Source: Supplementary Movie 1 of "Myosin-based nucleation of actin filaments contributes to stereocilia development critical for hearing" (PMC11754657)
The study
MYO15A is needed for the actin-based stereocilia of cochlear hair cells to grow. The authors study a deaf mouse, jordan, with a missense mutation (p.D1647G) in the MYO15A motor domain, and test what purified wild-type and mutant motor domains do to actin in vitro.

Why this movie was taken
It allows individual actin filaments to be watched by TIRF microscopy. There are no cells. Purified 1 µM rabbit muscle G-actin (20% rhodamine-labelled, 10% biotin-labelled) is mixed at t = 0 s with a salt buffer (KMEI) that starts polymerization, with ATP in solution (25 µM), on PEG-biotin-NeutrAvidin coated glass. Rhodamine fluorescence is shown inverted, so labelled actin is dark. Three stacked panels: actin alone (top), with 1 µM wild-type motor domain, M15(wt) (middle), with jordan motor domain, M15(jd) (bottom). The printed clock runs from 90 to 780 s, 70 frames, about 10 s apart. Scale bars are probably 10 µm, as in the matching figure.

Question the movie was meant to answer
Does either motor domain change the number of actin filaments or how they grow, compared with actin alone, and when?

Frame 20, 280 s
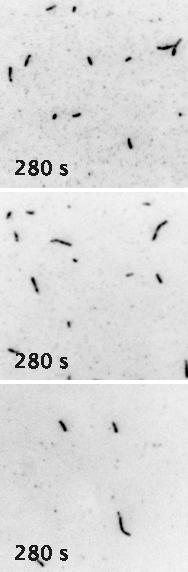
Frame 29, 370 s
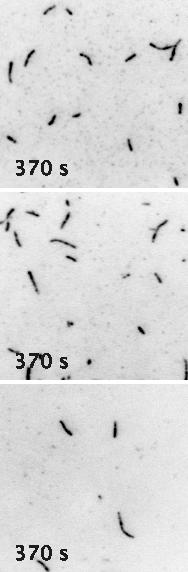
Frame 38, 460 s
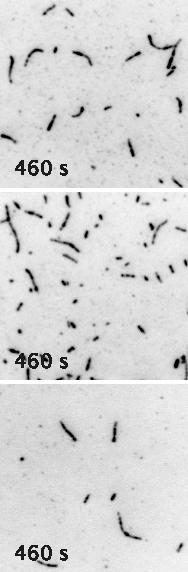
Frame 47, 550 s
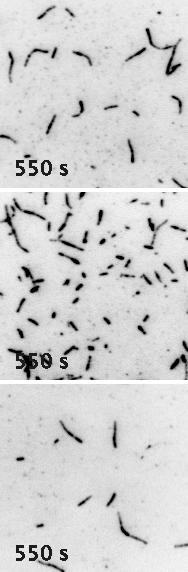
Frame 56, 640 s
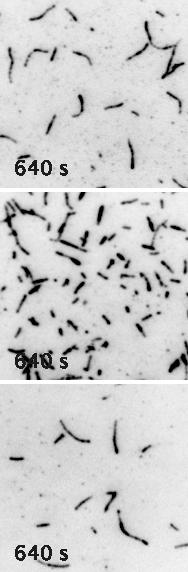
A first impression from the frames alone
Wild-type motor domain triggers a delayed burst of filament formation after about 380 s. Seen: M15(wt) holds about 20 objects at 370 s, 45-50 at 460 s and 80-90 at 640 s, while actin alone and jordan add only a few filaments each. Known: spontaneous nucleation is fastest when monomer is highest, so nucleation that accelerates this late needs a change of state. Inference: falling ATP puts the motor into ADP or nucleotide-free states that stabilize actin oligomers. If so, the motor would be an actin nucleator gated by its own nucleotide cycle. Slow activation of the motor, motor-decorated filaments promoting more filaments, or surface capture that switches on late are alternatives.

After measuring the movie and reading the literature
Motor starts making actin filaments late, as published
In this movie the normal hair-cell motor, but not the deafness mutant, begins to create many new actin filaments about six minutes into the reaction, probably once its ATP fuel runs out, and the paper already reports, measures and explains this.

What was not tested comes first: nobody measured ATP in this reaction, and I found no regeneration or add-back experiment. ATP exhaustion as the trigger is an inference.

The observation is real, in the one wild-type field available. Filaments accumulate slowly for about five minutes, then much faster: 18 new persistent objects in 110-380 s and 63 in 380-740 s, against 11 then 12 for actin alone and 6 then 11 for jordan. A two-line fit to the count breaks at 340 s at three thresholds. The frames show short rods that stay and grow. Two details differ from the reader: I count 60-65 objects at 640 s, not 80-90, and after correction for crowding the 'burst' is a step to a sustained rate.

Movie 2 is the key control. Without free ATP the wild-type motor has 74 objects by 120 s while actin alone and jordan have about 5. So the delay depends on ATP. Bulk pyrene assays show the same pair of behaviours, arguing against late surface capture as the main cause. Severing is unlikely: without ATP, births begin when total visible filament is only 23 px long. Births in the ATP movie are no nearer old filaments than chance (63 births, p = 0.22), which gives no support to autocatalysis but would miss drifting products.

As a consistency check, the paper's ATPase constants would spend 25 uM ATP in 313-417 s for an assumed 0.1-0 uM F-actin, bracketing the break. This is not proof: the same constants put jordan's exhaustion in the bulk assay near 1000 s, where the figure shows about 600 s. They also predict jordan runs out at about 350 s here; I could not verify that because my elongation tracking failed its control. That jordan stays at control level even without ATP is seen directly in Movie 2.

The finding is not new. The source paper describes 'a burst in filament density', plots it (Fig. 7B), gives the same ATP explanation, and runs the ATP-free and bulk assays (Figs 7G,H and 6A,B). Its 2022 companion, PMC9299544, shows that ADP blunts nucleation.

The residue is that the delayed rise is about four to six times slower than the ATP-free one, one field each. ADP inhibition, gradual ATP loss or used monomer could each explain it. Verdict: confirmed, interpretation supported, already published.

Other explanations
1. Late surface capture as the main cause, 5%. Against: bulk acceleration (Fig. 6A,B). For: new objects have a median of 9 px, compatible with landing of already formed short filaments; a contribution is not excluded.
2. Autocatalysis by motor-decorated filaments, 4%. Against: 63 births at 310-650 s are not significantly nearer old filaments than random (median 10.3 vs 11.1 px, 95% null 9.4-13.0, p = 0.22), and area-corrected births step up then do not climb (33, 25, 32, 20 per 90 s) while filament length doubles (426 to 854 px, 460-640 s). Weakness: monomer loss and diffusing products.
3. Severing, 3%. Against: without ATP, births begin when the 12 visible objects at 80 s total 23 px of skeleton, leaving little to cut. The proximity test misses fragments that drift.
4. Slow motor activation independent of ATP, 2%. Against: nucleation by 80 s without ATP.
5. Imaging artefact, 1%. Against: checks.

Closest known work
PMC11754657 (source, opened): same movie, observation and explanation. Nothing of the finding is left as new.
PMC9299544 (2022 companion, opened): wt motor nucleates without nucleotide, less with saturating Mg-ADP (pyrene half-time about doubled; TIRF density blunted), and it cites older muscle S1 nucleation. Differs: no delayed rise as ATP runs down.
PMC7948958 (2021, opened): ATPase mechanism; basal rate 0.05-0.1/s limited by phosphate release; no nucleation.
Searches in checks showed nothing closer.

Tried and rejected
A check returned no output; rewritten as a check. Automated elongation rates failed their own control: actin alone fell to a median of 0.9 nm/s after 510 s (n = 36) although its filaments visibly grow and the paper gives 16 nm/s; so they are not used. Jordan had only 2, 4 and 17 segments, so elongation slowing could not serve as a marker of its ATP exhaustion. The fall in raw wt births after 650 s, first read as evidence against autocatalysis, was dropped: it is largely crowding (free area down to 0.39). The sharpness measure in a check mixes focus with filament content and was not used.

